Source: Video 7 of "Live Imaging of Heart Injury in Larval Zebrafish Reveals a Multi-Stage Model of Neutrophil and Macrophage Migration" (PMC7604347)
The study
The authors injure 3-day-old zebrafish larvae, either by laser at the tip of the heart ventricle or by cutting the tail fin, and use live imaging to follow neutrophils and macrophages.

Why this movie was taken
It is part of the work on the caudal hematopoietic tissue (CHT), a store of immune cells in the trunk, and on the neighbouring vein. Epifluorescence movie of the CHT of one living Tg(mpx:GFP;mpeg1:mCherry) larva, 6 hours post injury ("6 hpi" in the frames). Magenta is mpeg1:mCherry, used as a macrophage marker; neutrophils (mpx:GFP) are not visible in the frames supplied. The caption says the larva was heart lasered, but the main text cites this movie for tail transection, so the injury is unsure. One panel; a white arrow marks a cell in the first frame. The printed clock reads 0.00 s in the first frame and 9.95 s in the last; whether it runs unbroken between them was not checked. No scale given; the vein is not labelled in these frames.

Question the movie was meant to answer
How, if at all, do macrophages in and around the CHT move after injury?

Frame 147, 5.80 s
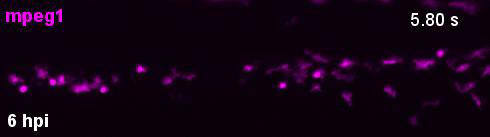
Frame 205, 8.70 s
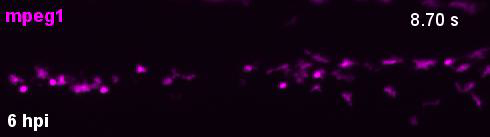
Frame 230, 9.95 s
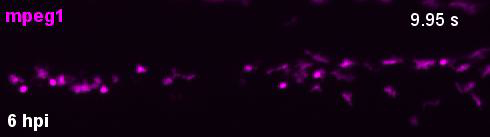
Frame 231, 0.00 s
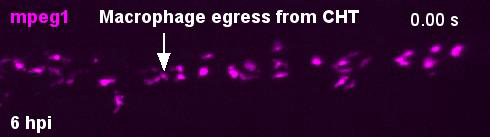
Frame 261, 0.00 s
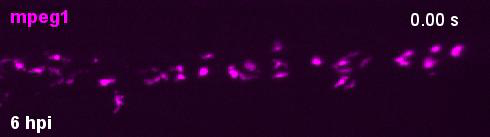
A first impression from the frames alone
The 'rolling' macrophage makes a U-turn and comes back on a separate, parallel track. Seen: the cell travels one way until about 6.35 s, jumps ahead, is held at about 7.0-7.65 s, then returns about one diameter nearer the band and is still returning at 9.95 s. Stationary neighbours rule out larval movement. Known: a vein normally carries cells one way, and leukocyte rolling follows the flow. Inference: the cell probably switched between two plexus channels with opposed or recirculating flow around an unlabelled post of tissue. A junction could then return a partly released macrophage to the niche. The 'rolling' title does not describe this.

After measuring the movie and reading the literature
"Rolling" macrophage turns back on a parallel track
In one injured zebrafish larva, one round immune cell labelled as rolling in the tail vein moves slowly one way, darts to a corner, is held for about a second and then slides back on a parallel path; it may have passed between two connected small vessels, but the vessels were not imaged.

What could not be tested comes first: vessel walls, flow direction and depth are not imaged, and no other flowing cell in clip 1 reports the flow. The cause of the turn is therefore inferred from one event.

What is seen is firm. For six seconds a round mpeg1-positive cell creeps to image right at about 6 px/s along the upper edge of the macrophage band. It speeds up, covers about 13 px in 0.2 s while stretched along its path, and is held from about 6.9 to 8.0 s. It leaves down and left at about 30 px/s, slows to 3 px/s on a track 8.6 px below the first, and is still returning at the end, having retraced about 20 of 60 px. The holding place is dark before and after, frames are not spliced and the field drifts less than 0.3 px. Its light varies by 15-20% and its outline becomes less round, compatible with a change of depth or shape. The hold is longer than first reported, and the jump is a continuous dash.

The turn is 1 of 7 moving cells in three recordings. Five of five neutrophils in Video 6 and the macrophage in clip 2 go left without turning. Figures 4 and 5 and Video 8 are head-left. If clip 1 is too, the return leg follows the vein and the labelled 'rolling' leg is the anomalous one.

The speed excludes crawling (about 5 µm/min in Fig. 5G), so blood probably carried the cell. A 2.5 Hz modulation of early outbound motion matches tissue pulsation, but it disappears later and a 5 px spatial period has more raw power, so it is weak support. For this cell I give connected channels with opposed flow about 55%; one-lumen recirculation, overlapping vessels and brief flow reversal share about 40%. An arterial outbound leg is the less likely version, because wall shear is highest there.

The source describes rolling and egress, not the turn, in the passages read. The nearest paper opened shows unequal flow in neighbouring caudal-vein loop branches near this age; red cells are known to bounce around plexus pillars. What remains new is one film of one leukocyte turning back. That it returns to the niche, or that injury matters, is untested.

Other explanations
(1) Recirculation or a side pocket in one wide lumen: about 18%. For: compact U, hold at the turn. Against: steady return for 1.5 s on a track 8.6 px away. Not excluded; needs vessel labels.
(2) Vessels overlapping in depth, not a planar plexus loop: about 12%. Light and shape changes along the path are compatible. Not excluded.
(3) Transient flow reversal in one lumen: about 10%. Against: different return track, no tissue movement, tissue pulsation present. No second moving cell in clip 1 tests it.
(4) Active crawling against flow: about 3%; speed is against it.
(5) A different macrophage returning: about 1%; continuity and emptied hold site are against it.
(6) Splice, duplicate frames or drift: about 1%; excluded by checks.

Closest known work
Nearest paper opened: PMC8318303 (passages). Neighbouring branches of caudal-vein loops differ in flow velocity; one slows, stops at 56 hpf and regresses by 73.5 hpf. Same: connected parallel branches near this age. Different: red-cell flow, no leukocyte, and no opposed flow in the passages read. What is left as new: one film of one macrophage-marked cell turning back, with the vessel cause untested.
Others opened, in passages: PMC7604347 (source; same cell, called rolling only); PMC6026200 (pillars, red cells bouncing around them, 24-42 hpf); PMC10706262 (pillar and mesh remodelling); PMC5054008 (model of red cells hanging on pillars); PMC10721208 (wall shear highest in caudal artery, low in plexus, 2 dpf); PMC8453019 (neutrophils counted in caudal vein after transection).
Not opened: PMC10503216 (title and abstract: neutrophil crawling against flow).
Ten title/abstract searches returned no leukocyte turning back at a plexus junction; absence from these searches is weak evidence.

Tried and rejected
Rejected: different cell, drift, splice. Negative: sd/max maps and high-pass kymographs found no other flowing cell in clip 1, while showing the known one clearly. Inconclusive: 2.5 Hz modulation, because it is lost in later windows and a 5 px spatial period has more raw power; no arterial-versus-venous argument is made from it. Video 6 residual spectra near 1 Hz gave no heartbeat comparison. One script failed and was rerun. My earlier count of six neutrophils was wrong: five cells, six segments.

